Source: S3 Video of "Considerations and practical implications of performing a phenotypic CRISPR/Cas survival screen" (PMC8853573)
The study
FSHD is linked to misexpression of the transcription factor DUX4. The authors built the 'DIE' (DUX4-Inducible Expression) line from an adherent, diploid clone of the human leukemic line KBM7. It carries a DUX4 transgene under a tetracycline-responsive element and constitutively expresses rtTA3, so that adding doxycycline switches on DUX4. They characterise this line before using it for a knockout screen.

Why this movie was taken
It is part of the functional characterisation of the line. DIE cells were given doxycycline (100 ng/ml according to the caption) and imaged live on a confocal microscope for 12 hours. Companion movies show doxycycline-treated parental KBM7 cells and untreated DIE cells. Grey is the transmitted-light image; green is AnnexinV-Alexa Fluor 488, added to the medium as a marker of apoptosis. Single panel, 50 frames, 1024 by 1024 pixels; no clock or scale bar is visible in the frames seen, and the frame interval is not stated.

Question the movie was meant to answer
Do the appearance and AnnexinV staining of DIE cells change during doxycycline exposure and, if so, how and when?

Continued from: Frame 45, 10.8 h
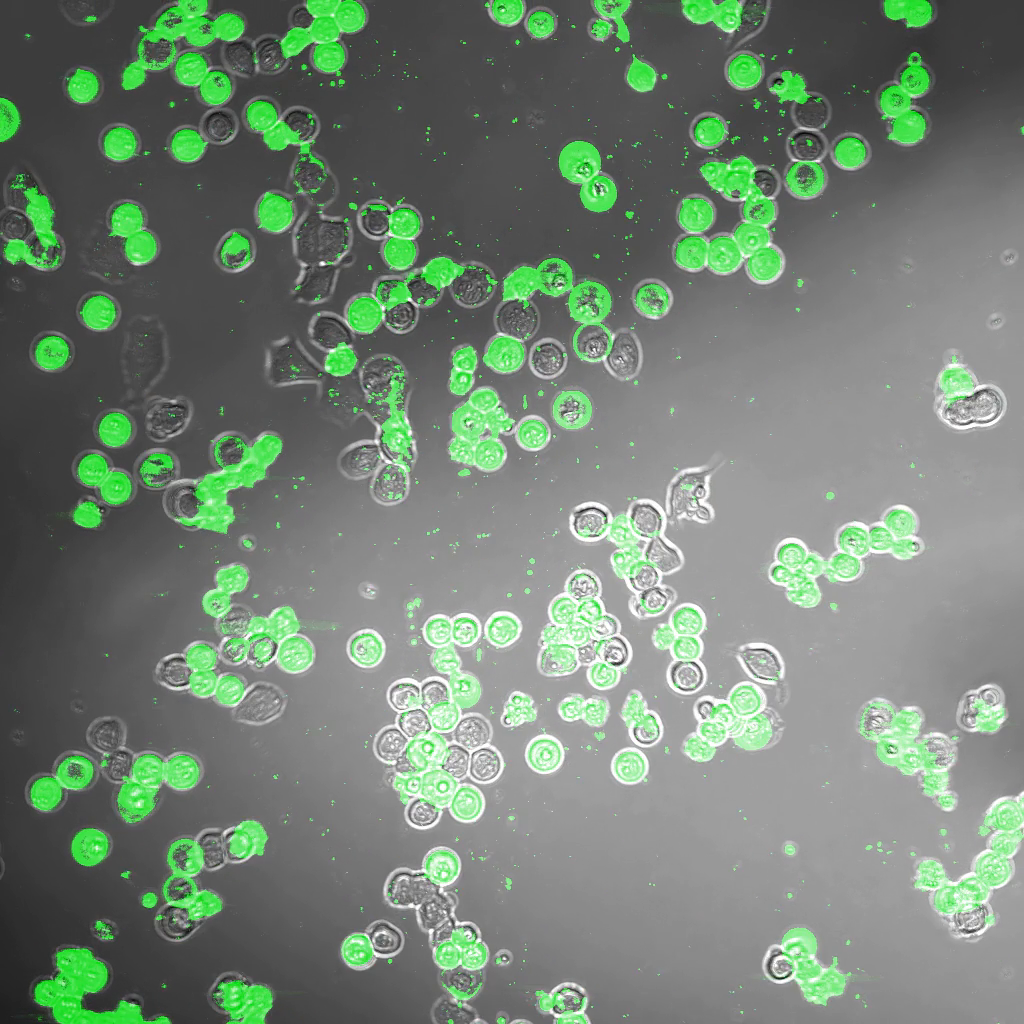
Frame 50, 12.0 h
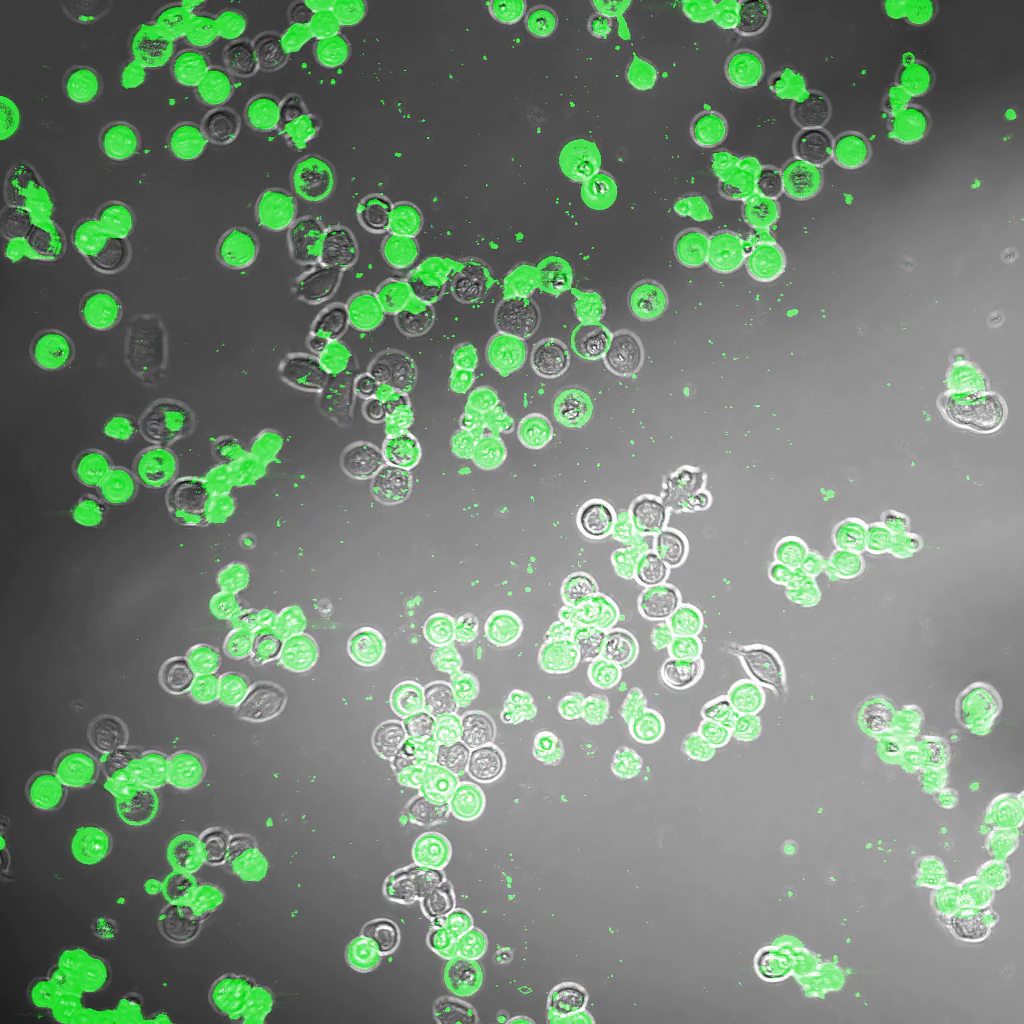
The DIE population ends with few spread cells left: most are labelled, crumpled or rounded, and the labelled area has nearly levelled off. Its last attached cells are still entering death. A flat cell beside an upper-left labelled pair rounds by 11.5 h with little label. At the top of the upper central island, one cell detaches and gains an AnnexinV rim within about a quarter-hour, while two flat neighbours below it contract by 11.5 h, become lobed and show patches by 12.0 h.

Local onset now recurs. The lobed partner left unlabelled at 10.8 h gains a patch by 11.5 h, then becomes smooth and larger, and another patchy cell fills completely. This fits a local breach or exposure followed by failing contractility and swelling, although adhering debris could contribute to small patches. Filled cells elsewhere collapse into small remnants.

The isolated cell that had partly respread withdraws its thin process and blebs again, with little label, while a nearby spindle-shaped cell stays spread, so commitment remains uneven. The course fits delayed DUX4-driven apoptosis with secondary lysis, but attributing it to DUX4 needs the untreated DIE and doxycycline-treated parental controls.

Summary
DIE cells are built so that doxycycline-bound rtTA3 drives DUX4. The movie shows the population's fate, not the DUX4 protein. At 0 h most cells are spread in cohesive islands and exclude AnnexinV, apart from background death. By 1.7 h many have rounded, some through mitosis, and islands are splitting, with little label. AnnexinV-positive cells multiply across separate islands by 3.4 h, nearly triple by 4.7 h and are widespread by 6.1 h. Labelled area passes half its final value near 5.6 h and nearly levels off after about 9 h. Cells commonly contract, bleb, bind AnnexinV, then become smooth and round as label fills them. This fits caspase-driven contraction and phosphatidylserine exposure, followed by membrane failure. Swollen cells crumple from about 4 h; from 5.6 h both filled and rim-labelled cells burst into particles, often leaving compact remnants. By 12.0 h few cells remain spread, though a sizeable minority still exclude AnnexinV. The lag fits the time needed to make DUX4 and its downstream products; the stagger probably reflects uneven DUX4 levels or death thresholds.

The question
Yes, both change. Rounding and island breakup lead (1.7 h against 0 h), AnnexinV follows in scattered cells (3.4 h), and labelling becomes widespread between 4.7 and 6.1 h. The 9.1 and 12.0 h frames show near-complete loss of spread cells. The companion movies support a doxycycline effect that needs the DIE line: label covers about 13% of the field here at the end, against about 4% in untreated DIE cells and 1.4% in doxycycline-treated parental cells, and both controls keep extensive spread islands. Untreated DIE cells do round and label late, mostly after about 7 h, so some late death here may come from leaky DUX4 or culture and imaging stress. Timing is approximate, because frames are assumed evenly spaced across 12 h and the delay between doxycycline addition and imaging is unstated. How is only partly answered: blebbing supports apoptosis, but AnnexinV also enters ruptured cells, and DUX4 itself is not imaged.

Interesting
1. Contraction is separable from AnnexinV binding. Some early round cells are in mitosis and their daughters respread, up to about 3.4 h. Later, rounded cells in the lower central cluster stay unlabelled from 9.1 to 12.0 h, and an isolated cell blebs from about 5.9 h, appears partly to respread by 10.8 h, then blebs again with only specks of label. Rounding may be reversible, or death delayed. Confidence is high for the mitoses, moderate for the rest. Test: track single cells with DUX4 and caspase-3 reporters, with caspase or ROCK inhibition.

2. AnnexinV can start as a local patch, before smoothing, enlargement and filling (clearest at 10.5-12.0 h). This could mean local scrambling or a membrane breach; in other cells, caspase-3-cleaved gasdermin E promotes secondary necrosis (PMC5216131) and NINJ1 drives membrane rupture, including after apoptosis (PMC9754625). Confidence is moderate for the sequence, low for mechanism; adhering debris could mimic patches. Test: faster imaging with a membrane-impermeant DNA dye, and knockouts of these proteins.

3. Fragments of burst cells coat spread neighbours (from about 5.9 h), some of which round later. This could be passive adhesion, inflating labelled area, or could harm recipients. Confidence is fairly high for coating, low for harm. Test: add labelled apoptotic debris to uninduced cells.

